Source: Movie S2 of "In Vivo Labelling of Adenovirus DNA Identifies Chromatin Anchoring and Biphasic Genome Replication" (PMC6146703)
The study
The authors put the ANCHOR3 DNA-tagging system, derived from a bacterial partitioning system, into an adenovirus type 5 vector lacking E1 and E3, and use it to follow viral genomes in living cells. The OR3-GFP protein binds the Anch sequence in the viral DNA and oligomerizes there, so a tagged genome can show as a fluorescent spot; unbound OR3-GFP is diffuse.

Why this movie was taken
To follow OR3-GFP over the first hours of infection. U2OS human epithelial cells were transiently transfected with an OR3-GFP plasmid, because expression from the viral genome is delayed, and infected with Ad5-ΔE1ΔE3-ANCHOR3-GFP. Widefield microscope; 5 Z-planes at 0.3 µm every 8 min, best focal plane shown. Both panels are the same field in the GFP channel, in grey: left, after nearest-neighbour deconvolution; right, unprocessed. The printed clock runs from 00:00 to 06:00 (h:min); whether zero is the moment of virus addition is not stated. No scale bar.

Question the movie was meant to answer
Does the distribution of OR3-GFP in the cell change during the first hours of infection, and if so how, when and where?

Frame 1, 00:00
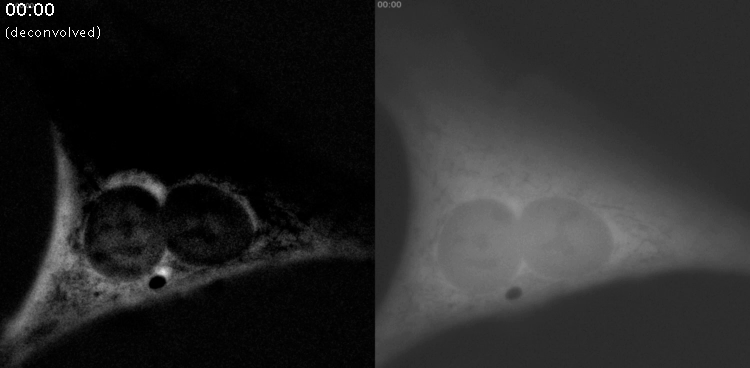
This U2OS cell carries two abutting nuclei, so it is probably binucleate, and it has made OR3-GFP from a transfected plasmid before the virus can supply its own. In other work, adenovirus 5 enters by endocytosis, escapes into the cytosol, rides dynein along microtubules to the nucleus, docks at nuclear pores and releases its DNA, still coated with viral protein VII, into the nucleoplasm. OR3-GFP should reach the Anch sequence only once the capsid has opened and the DNA is accessible, so a spot would report an exposed genome rather than an intact particle. Because the vector lacks E1, early spots would most likely be incoming genomes, not replicated ones.

At this moment OR3-GFP is in its unbound state: it fills the cytoplasm diffusely, and neither nucleus holds a distinct spot. The nuclei are dimmer than the cytoplasm around them, modestly in the raw panel and more starkly after deconvolution, which suppresses diffuse signal. The protein therefore seems to enter nuclei only partly, perhaps because its dimers pass the pores slowly. Darker nuclear patches are probably nucleoli, fine dark threads in the cytoplasm probably mitochondria, and the dark oval below the nuclei probably a vacuole, all excluding the protein.

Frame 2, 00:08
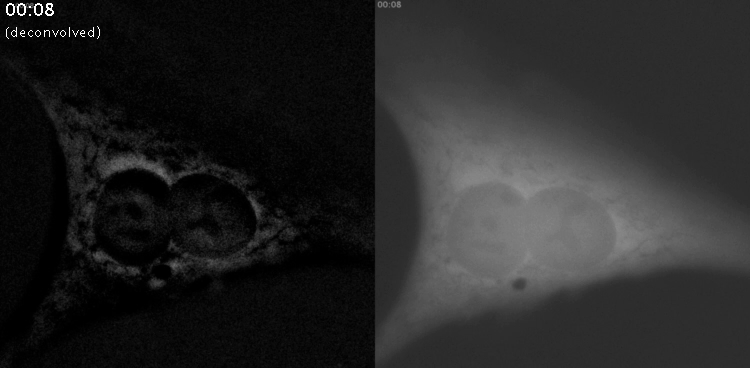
The cell is moving its nuclei: in eight minutes the first nucleus has travelled about a fifth of its own diameter toward the cell's upper margin, roughly twice as far as the second, so the pair has begun to rotate. The upper margin has advanced less and the lower margin has hardly moved, so this is not simply the whole cell shifting. Cytoskeletal forces that position nuclei during ordinary cell movement would do this, and nothing ties it to the virus.

OR3-GFP is still unbound. It fills the cytoplasm diffusely and enters the nuclei only partly, with no discrete spot in either nucleus or at its rim. The unprocessed panel shows almost the same balance between cytoplasm and nuclei, so the dimmer cytoplasm and sharper nucleoli after deconvolution more likely reflect a different best focal plane than loss or transfer of protein. The bright patch that touched the vacuole-like body has given way to weaker patches and is not evidence of a bound genome.

The absence of spots fits viral DNA still enclosed in capsids, but these particles are unlabelled. An exposed genome with too little OR3-GFP, or outside the chosen plane, would look the same.

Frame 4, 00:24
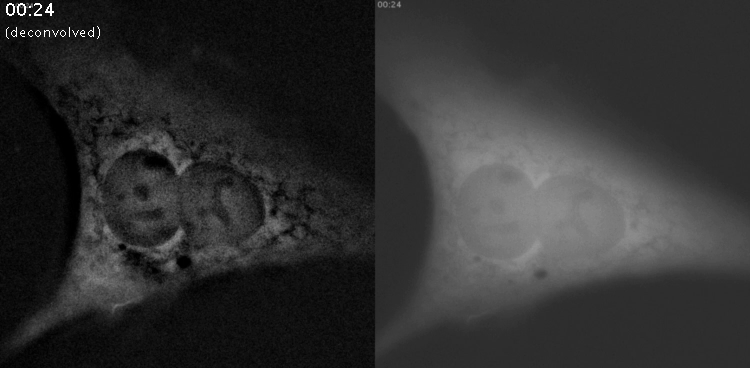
OR3-GFP is still unbound at 24 minutes: neither nucleus, nor its rim, holds a compact spot. Both nuclei look fuller of protein after deconvolution, but in the unprocessed panel both remain about a tenth dimmer than the cytosol at their edges, much as before. A wave of import is therefore unlikely. The cytoplasm and its mitochondria-like threads change appearance at the same time, so a shift in the chosen focal plane explains more of this. The nucleolus-like patches are clearer, including a curved one in the second nucleus, and still exclude the protein.

The nuclei keep travelling toward the upper margin, and the first has now covered over two fifths of its diameter since 00:00, farther than the second. The pair is turning as it moves, as nuclei pulled or pushed by the cytoskeleton would.

Cytoplasmic OR3-GFP is brightest in the clefts where the two nuclei meet, probably because cytosol is squeezed in there with few organelles to exclude it. A thin bright line at the cell's lower margin, with a faint raw counterpart, is probably a membrane fold or ruffle rather than a genome, since bound DNA should form a dot.

Viral DNA thus remains undetected, whether still encapsidated, too weakly bound or out of plane.

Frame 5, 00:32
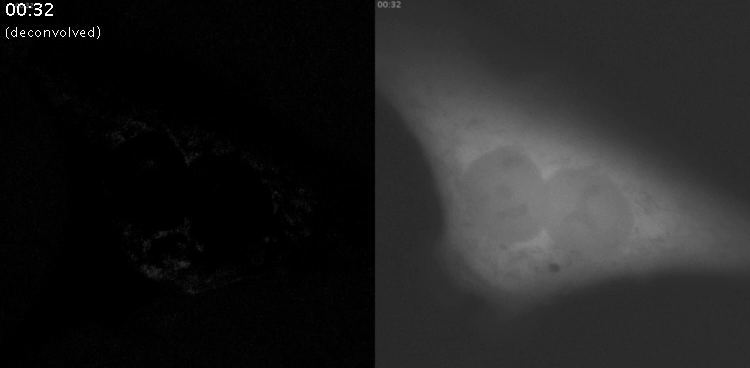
The cell has pulled in one of its arms within eight minutes: the process that reached away from the first nucleus toward the lower margin is gone, leaving a rounded edge with only a faint, thin fringe beyond it. Actomyosin contraction after adhesions let go would probably do this, as in ordinary cell movement, and nothing ties it to the virus. Both nuclei and the vacuole-like body shift away from the retracting side in the same interval, but this continues a migration already under way. The first nucleus has now moved about three fifths of its diameter since 00:00 and the pair has turned by roughly 15 degrees, so retraction alone does not explain it.

OR3-GFP has not been lost or exported, although deconvolution now leaves only cytoplasmic patches. The unprocessed cell is nearly as bright as before, and its nuclei are no darker relative to the adjacent cytosol than at 00:24. Retracted cytoplasm adding out-of-focus light, or a new focal plane, could explain the dark deconvolved image.

Neither nucleus shows a compact spot. The faint smudge in the first nucleus and the specks beside the second are not convincing in the unprocessed panel, so exposed viral DNA remains undetected.

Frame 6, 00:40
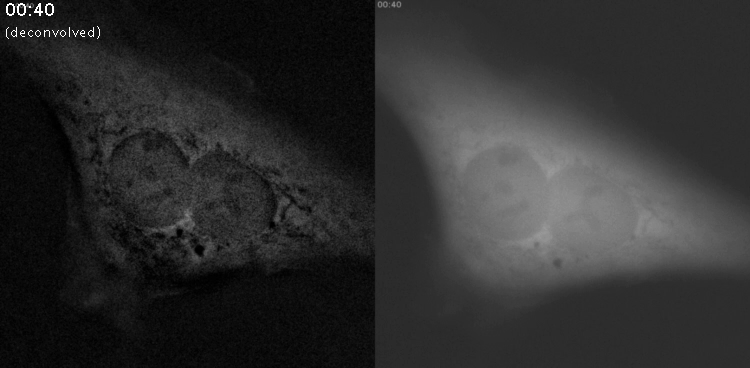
OR3-GFP remains unbound and present in both nuclei, so the dark deconvolved nuclei at 00:32 did not reflect export. Both compartments reappear together here, while the unprocessed cell keeps nearly its earlier brightness. The first nucleus stays slightly darker than the cytosol, and the second a little less so. Their outlines and nucleoli also look different, so a new focal plane explains the deconvolved recovery better than eight minutes of import.

The smudge in the first nucleus and the specks beside the second are gone, which supports dismissing them as bound genomes. OR3-GFP is still brightest in the cleft between the nuclei, as an irregular pool of cytosol rather than a dot. Two rounded bodies below it exclude the protein and are probably vesicles or vacuoles.

The nuclei have almost stopped moving now that the arm is gone. A faint, thin sheet of cytoplasm extends beyond the lower margin, either left there by the arm or newly spread.

Exposed viral DNA remains undetected.

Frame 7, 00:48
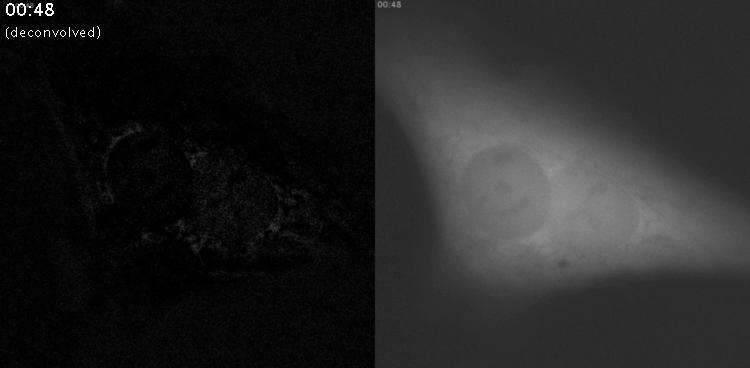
OR3-GFP is still unbound at 48 minutes, with no compact spot in either nucleus or at its rim. In the unprocessed panel the first nucleus is crisply outlined and darker than the cytoplasm, with clear nucleoli, while the second almost blends into its surroundings. Import into one nucleus and export from the other within eight minutes, in shared cytoplasm, is unlikely. The two nuclei more probably sit at slightly different heights, so this plane cuts the first through its middle and the second nearer its top or bottom, where cytoplasmic protein above or below fills in the contrast.

The deconvolved cell has gone dark again, as at 00:32, while the unprocessed cell stays bright and nearly the same shape. That recurrence without a new retraction favours focus over the piled-up cytoplasm I suggested then. The remaining perinuclear patches are irregular cytosol between organelles, not dots, so exposed viral DNA remains undetected.

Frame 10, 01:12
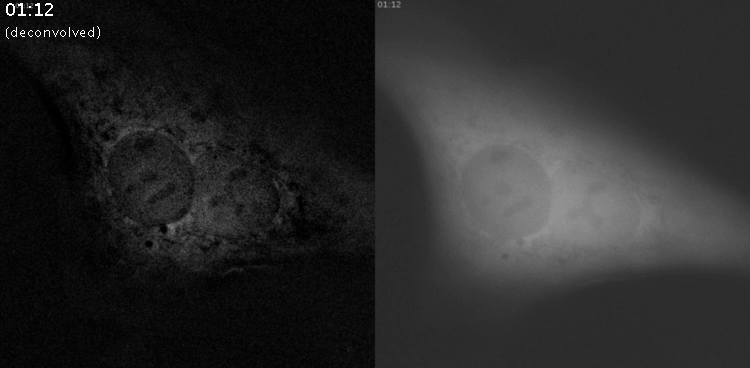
OR3-GFP is still unbound at 72 minutes and shows no sustained movement between cytoplasm and nuclei. The deconvolved signal rises and falls repeatedly while the unprocessed cell stays almost constant, so focus or processing explains the brighter nuclei better than import. The first nucleus remains slightly darker than the cytoplasm, the second blends in, and their nucleoli still exclude the protein in roughly the same arrangement.

Two small round bodies below the first nucleus also exclude OR3-GFP and are probably vesicles. They lie in a different place from the dark body at 00:48, so either organelles have moved or others have come into focus. The bright patch beside the upper one is probably cytosol pressed against the nuclear envelope: it is irregular and continuous with the rim.

In other work, many adenovirus 5 particles reach nuclei within about an hour, but with clock zero undefined, the lack of a detectable genome does not show delayed entry.

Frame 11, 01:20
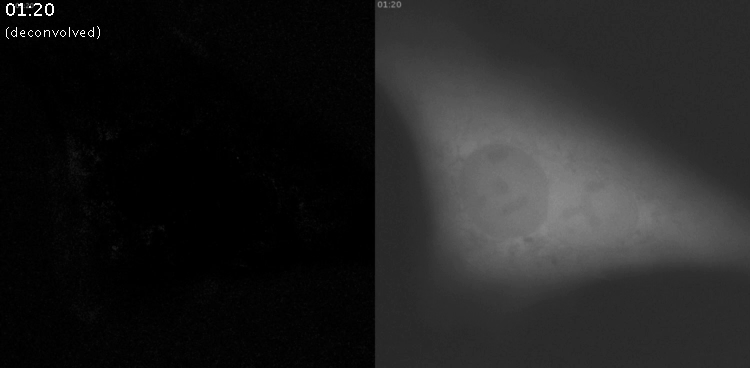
OR3-GFP may have gathered at one site for the first time: a small point now stands out in the upper part of the second nucleus, just inside its envelope, and it is present at the matching place in the unprocessed panel. An incoming genome, newly accessible near the pore it entered through, would look like this. Because the deconvolved image is computed from the same exposure, agreement between panels rules out a processing artefact but not camera noise. It would have to recur, and to move with the nucleus, before counting as a genome. Fainter specks along that nucleus's outer edge are less secure.

The rest of the protein is still diffuse and has not visibly moved between compartments. The deconvolved cell has gone almost black, as at 00:32 and 00:48, but the unprocessed cell keeps its shape and nearly its brightness, with both sets of nucleoli in place.

A cluster of small bodies that exclude the protein lies below the first nucleus, where fewer were distinct at 01:12. These are probably vesicles or vacuoles that have moved or come into focus, and nothing shows that they carry virus.

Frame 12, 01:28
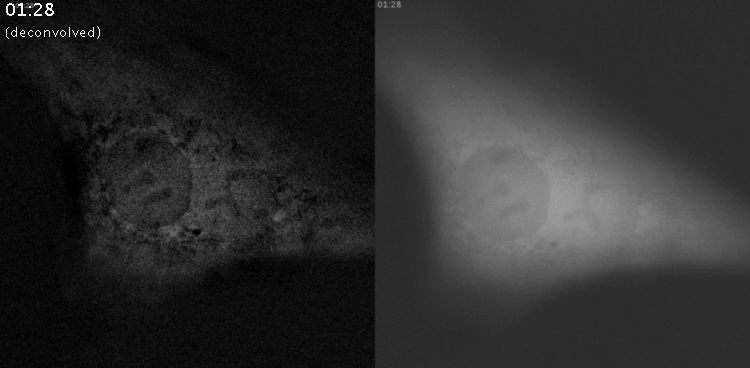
OR3-GFP may be holding at its one candidate site: the point just inside the second nucleus's upper envelope recurs at 88 minutes, in nearly the same place and faintly in both panels. Two successive views make random noise less likely. The nucleus has scarcely moved between them, however, so a fixed camera defect cannot yet be excluded, and the point has not brightened. A weakly labelled genome at or just inside the envelope remains a candidate explanation.

Elsewhere the protein is diffuse, and both nuclei hold some of it. Cytoplasm and nucleoplasm reappear together after deconvolution while the unprocessed cell barely changes, so this is not a sudden import. The first nucleus is still darker than the cytosol beside the second, the second blends in, and nucleoli exclude the protein in both.

The larger bright patch at the second nucleus's outer end appears in both panels, but its breadth suggests cytosol between organelles. Fewer of the bodies below the first nucleus are distinct now, probably because they moved or left focus.

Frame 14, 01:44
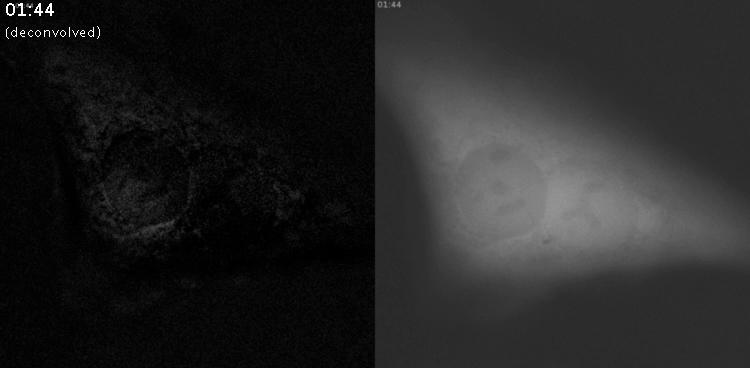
OR3-GFP is still mostly diffuse, but the candidate site in the second nucleus has survived another test. At 01:36 the point just inside its upper envelope was sharper than at 01:20 or 01:28 in the unprocessed panel, in nearly the same place, and clear in both panels. At 01:44 it is not distinct. Recurrence over three frames favours a real site holding a little OR3-GFP, perhaps one accessible incoming genome, that drifts in and out of the chosen plane. The nucleus has moved too little to exclude a camera defect.

Cytosolic protein outlines the first nucleus more clearly, first around much of its rim at 01:36 and now mainly as a thin arc along its lower edge. The unprocessed panel faintly supports that arc. It is broad and continuous, so it is probably cytosol held between the envelope and nearby organelles rather than a row of docked genomes.

The lower half of that nucleus looks fuller than the upper half only after deconvolution. Free protein should even out across a nucleus within seconds, so a tilted nucleus or a focus change is likelier than local accumulation. The body excluding protein below the first nucleus persists, probably as a vesicle.

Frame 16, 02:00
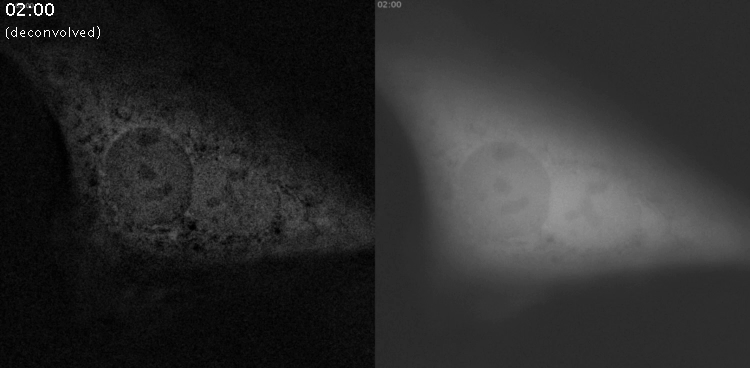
OR3-GFP is still mostly diffuse at two hours, and this frame gives one of the clearest views yet of both nuclei together. The first nucleus is evenly filled and dimmer than the cytosol toward the second nucleus. The second has lost its earlier deficit: in the unprocessed panel its lower half is now slightly brighter than the cytosol just below it, which could reflect slow entry or a thicker cell there. Nucleoli exclude the protein in both. The half-filled look of the first nucleus at 01:44 is gone, which supports tilt or focus over local accumulation.

The arc of cytosolic protein along that nucleus's lower edge has broken into short streaks, while a faint rim now follows its upper edge. Such shifting, elongated signal fits cytosol between organelles rather than docked genomes. The dark body below the cleft between the nuclei persists in both panels, so it is probably a real vesicle.

No strong spot stands out. The candidate site inside the second nucleus's upper envelope is at best faintly visible in both panels here and at 01:52, so this view neither confirms nor removes it; weakly labelled or out-of-plane genomes could be missed.

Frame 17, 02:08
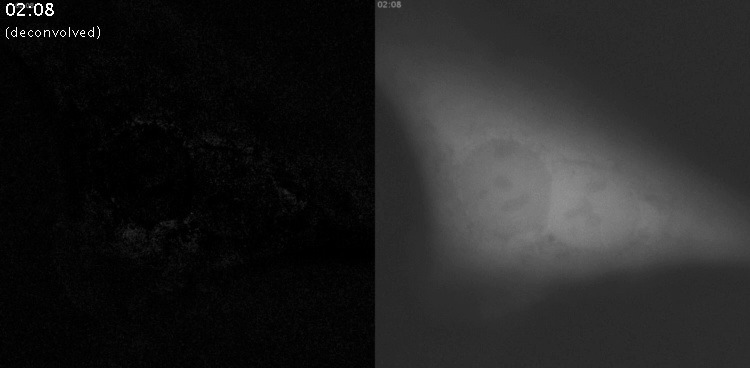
OR3-GFP is still mostly diffuse, with only the faint candidate point inside the second nucleus's upper envelope again detectable in both panels. The deconvolved nuclei have gone dark, but both remain well filled in the unprocessed panel, so the protein has not been exported. What survives deconvolution is mainly cytosol broken up by organelles: a patchy rim over the first nucleus, broader patches below it, and the familiar patch at the outer end of the second. A tiny point near the cleft adjoins these patches and is not a convincing genome.

In the unprocessed panel the second nucleus shows crisp nucleoli and a clearer upper boundary, and its nucleoplasm is a little brighter than the cytosol along its lower edge. That weakens my 00:48 idea that its poor contrast came from a plane near its top or bottom; it may hold relatively more OR3-GFP than the first, or sit under thicker cytoplasm. Neither would show that viral DNA has been bound.

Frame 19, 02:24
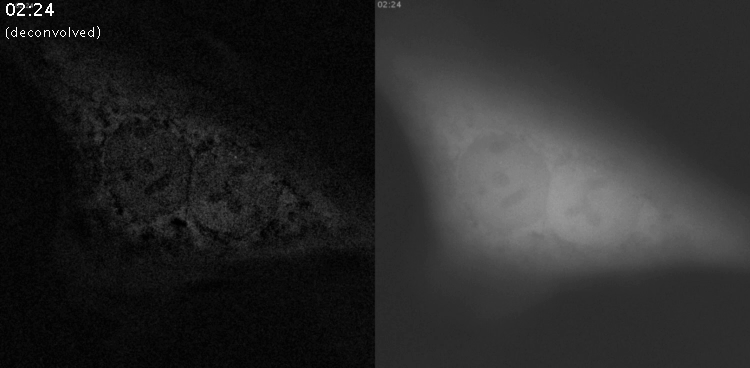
OR3-GFP has probably gathered at one site in the second nucleus: the point in its upper part, near the envelope, is now sharp in both panels. It was also present at 02:16, and it lies where points recurred at 01:20, 01:28 and 01:36, so random noise is unlikely. A weakly labelled incoming genome that became accessible near its entry site could look like this. It has shifted only slightly, as the nucleus has, so a camera defect is not yet fully excluded. A fainter point inside the first nucleus, close to a nucleolus, also appears in both panels but has no history.

The rest of the protein is still diffuse. Nucleoplasm and cytosol reappear together after deconvolution, so that jump is not import. In the unprocessed panel, however, the second nucleus has a clear lower boundary and is about a tenth brighter there than the cytosol, which fits slow nuclear entry or a thicker cell.

The contact between the nuclei, a bright strip at 02:16, is now mainly a thin dark line. The apposed envelopes, perhaps with ER between them, would exclude OR3-GFP there, and a different plane could reveal them. The vesicle-like body below the cleft persists.

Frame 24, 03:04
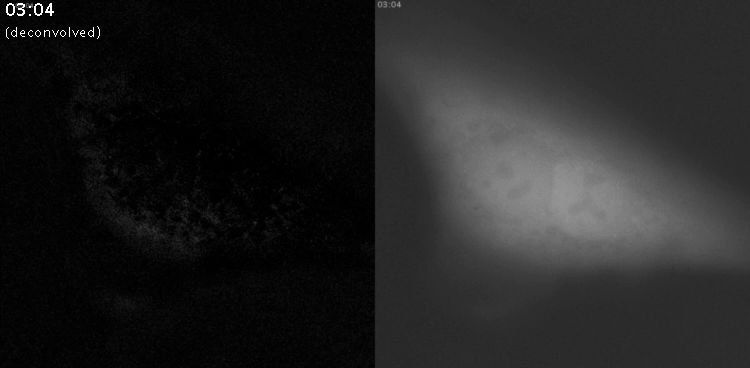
OR3-GFP is probably held at a real site in the second nucleus, and more sites are appearing beside it. The point near the upper envelope returned at 02:48 and 02:56 as one of the clearest in both panels, and since 01:36 it has moved with the nucleus, which argues against noise or a camera defect. At 02:56 a second point had joined it. At 03:04 several small points lie along the upper edge and one marks the lower edge, visible in deconvolution even though it suppresses the nucleoplasm. Exposed incoming genomes near the envelope would fit; small OR3-GFP aggregates cannot be excluded. The point near a nucleolus of the first nucleus recurred at 02:48 and 02:56, but faintly.

The unbound protein shows a slower change. In the unprocessed panel the first nucleus, still partly outlined at 02:24, increasingly blends into the cytosol although its nucleoli stay sharp, while the second is about a tenth brighter than the cytosol along its lower edge. Because this lasts several frames, my earlier dismissals of import, which concerned sudden jumps, may have missed gradual nuclear entry. Changes in cell thickness or focus could also contribute, and diffuse entry alone would not show DNA binding.

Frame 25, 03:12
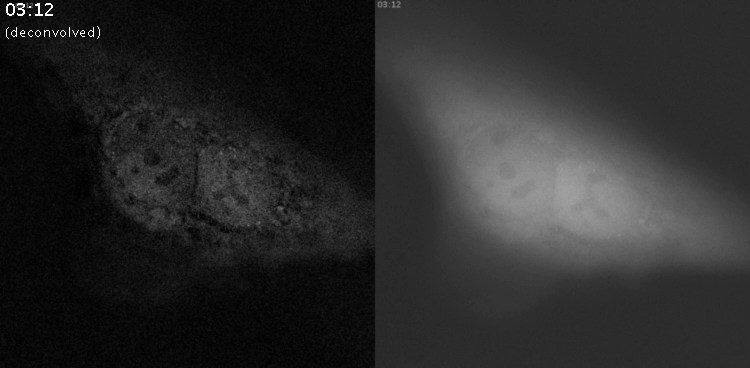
OR3-GFP has gathered at several sites around the second nucleus. About four small points sit together at its upper edge, at or just inside the envelope, and two more lie at its lower edge; all six are visible in both panels. The upper group includes the region of the recurring candidate, so one early site has become several. Separate incoming genomes, exposed near the pores where they entered, would look like this. In a companion movie of the study, a cell given the same vector about three hours earlier carries OR3-GFP dots around the nuclear rim that mostly coincide with TAF-Iβ, a marker of incoming adenovirus chromatin (PMC4557953), which favours genomes over aggregates.

A stronger spot lies beyond that nucleus's outer end, also in both panels. It sits among bodies that exclude the protein and is separate from the nucleus, so aggregated OR3-GFP is as likely as viral DNA.

The second nucleus is brighter than the cytosol at its lower edge in both panels, while the first largely blends in. This supports gradual nuclear accumulation, perhaps helped by retention inside, though cell thickness could still contribute.

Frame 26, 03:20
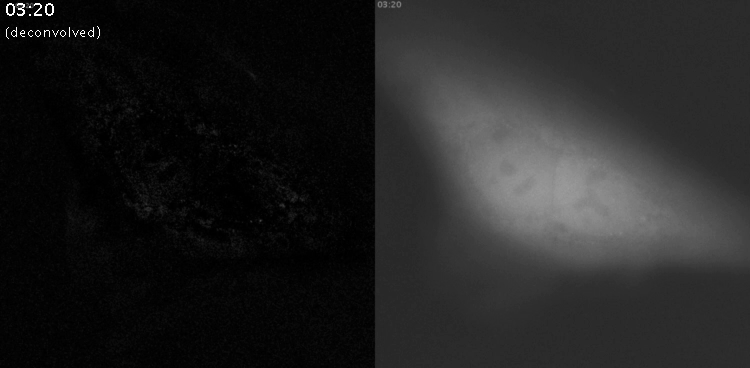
OR3-GFP is held at stable sites around the second nucleus, because the points seen at 03:12 have persisted. The cluster at its upper edge keeps nearly the same arrangement, and the pair at its lower edge is still there, even though deconvolution has suppressed the surrounding nucleoplasm. Both groups appear in the unprocessed panel too, and both have shifted slightly in much the same direction, as sites carried with the nucleus would, which argues against noise or a fixed camera defect. Several incoming genomes, exposed near the envelope and each gathering OR3-GFP, would fit. Small OR3-GFP aggregates there remain possible, and brightening since 03:12 is not evident.

The spot beyond that nucleus's outer end also persists in both panels, but among irregular cytosol patches its identity stays ambiguous. A few weaker points near the first nucleus's upper edge are only candidates.

Unbound protein still fills both nuclei in the unprocessed panel. The second stands out less than at 03:12, so its apparent accumulation depends partly on focus.

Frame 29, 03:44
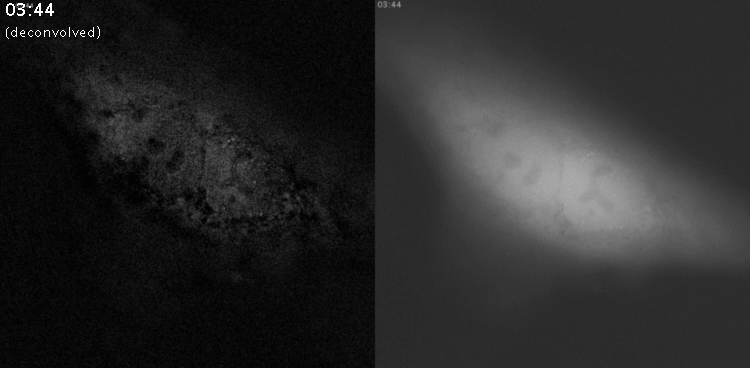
OR3-GFP keeps its sites at the second nucleus, and binding to exposed viral genomes is the leading explanation. At 03:36 four or five points stood along its upper edge in both panels and one strong point marked the lower edge; at 03:44 the upper points are the brightest so far and both groups are still present. The sites may be growing slowly as OR3-GFP oligomerizes on DNA, though the gain is small and focus could change their brightness. They hug the rim, so genomes just inside the envelope and docked, partly opened particles cannot be told apart. Small OR3-GFP aggregates remain possible.

A few fainter points lie deeper in the second nucleus and at the first nucleus's outer rim. The rim points had also appeared earlier in the unprocessed panel, so the first nucleus may hold a few genomes as well.

Unbound protein still predominates. The second nucleus is brighter than the cytosol at its clear lower boundary, which supports slow nuclear accumulation. The first has lost its earlier deficit and blends in at its edge. The cell is narrowing around both, so local thickness may contribute.

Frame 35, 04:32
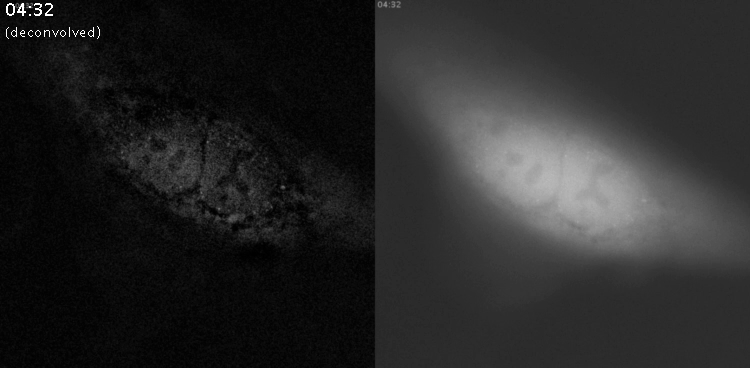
OR3-GFP has become more concentrated in and around both nuclei. In the unprocessed panel the nuclei are brighter by about half than at 00:00, while the signal of the whole cell has hardly changed and its footprint has shrunk by about a fifth. The cell is therefore redistributing protein it already had, and part of the rise is probably a thicker cell body. At the envelope itself the first nucleus has gone from about a tenth dimmer than the adjacent cytosol to about equal, and the second is now brighter along its lower edge. The nucleoli stand out more deeply in both nuclei. These changes favour some real nuclear entry, perhaps with retention inside.

Points persist along the second nucleus's upper and lower edges, and several mark the first nucleus's outer rim in both panels, so both nuclei may hold exposed genomes. The upper group has not kept brightening since 03:44.

The strongest spot, at the second nucleus's outer end, has recurred in both panels since 03:12 and is compact, which weakens trapped cytosol as its explanation. It has moved inward around the nuclear tip while the upper group has kept its place, so it is not fixed to the envelope there. A free aggregate of OR3-GFP or a cytoplasmic cluster of opened particles is at least as likely as a nuclear genome.

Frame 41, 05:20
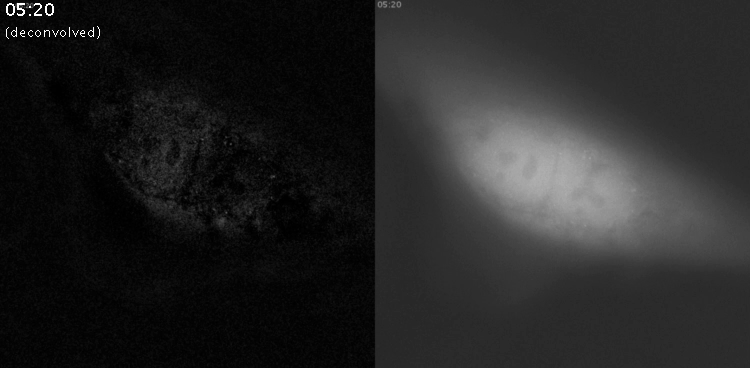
OR3-GFP stays gathered at the same compact sites around the second nucleus while the free protein fluctuates with focus, which favours stable binding to exposed viral genomes. At 04:56 deconvolution removed nearly all the diffuse protein, yet the group at the upper edge and points at the lower edge remained. At 05:20 three of the upper points are clear in both panels. The group is also somewhat brighter relative to its surroundings than at 04:32, so more OR3-GFP may have joined it, or its focus may be better. Small, stable aggregates cannot be excluded.

The upper group has kept to the envelope for about two hours without clearly spreading inward. Incoming genomes tethered near their entry sites, or particles opened at the pores, would behave this way. No spot enlarges into a replication-like domain, consistent with a vector lacking E1.

The outer spot is still bright but behaves differently: it keeps creeping around the nuclear tip toward the upper edge, so it is less likely to be an envelope-bound genome.

Points at the first nucleus's outer rim recur but remain weaker. Both nuclei still outshine the wider cytosol, so most OR3-GFP there is diffuse, but the contrast has not clearly increased since 04:32.

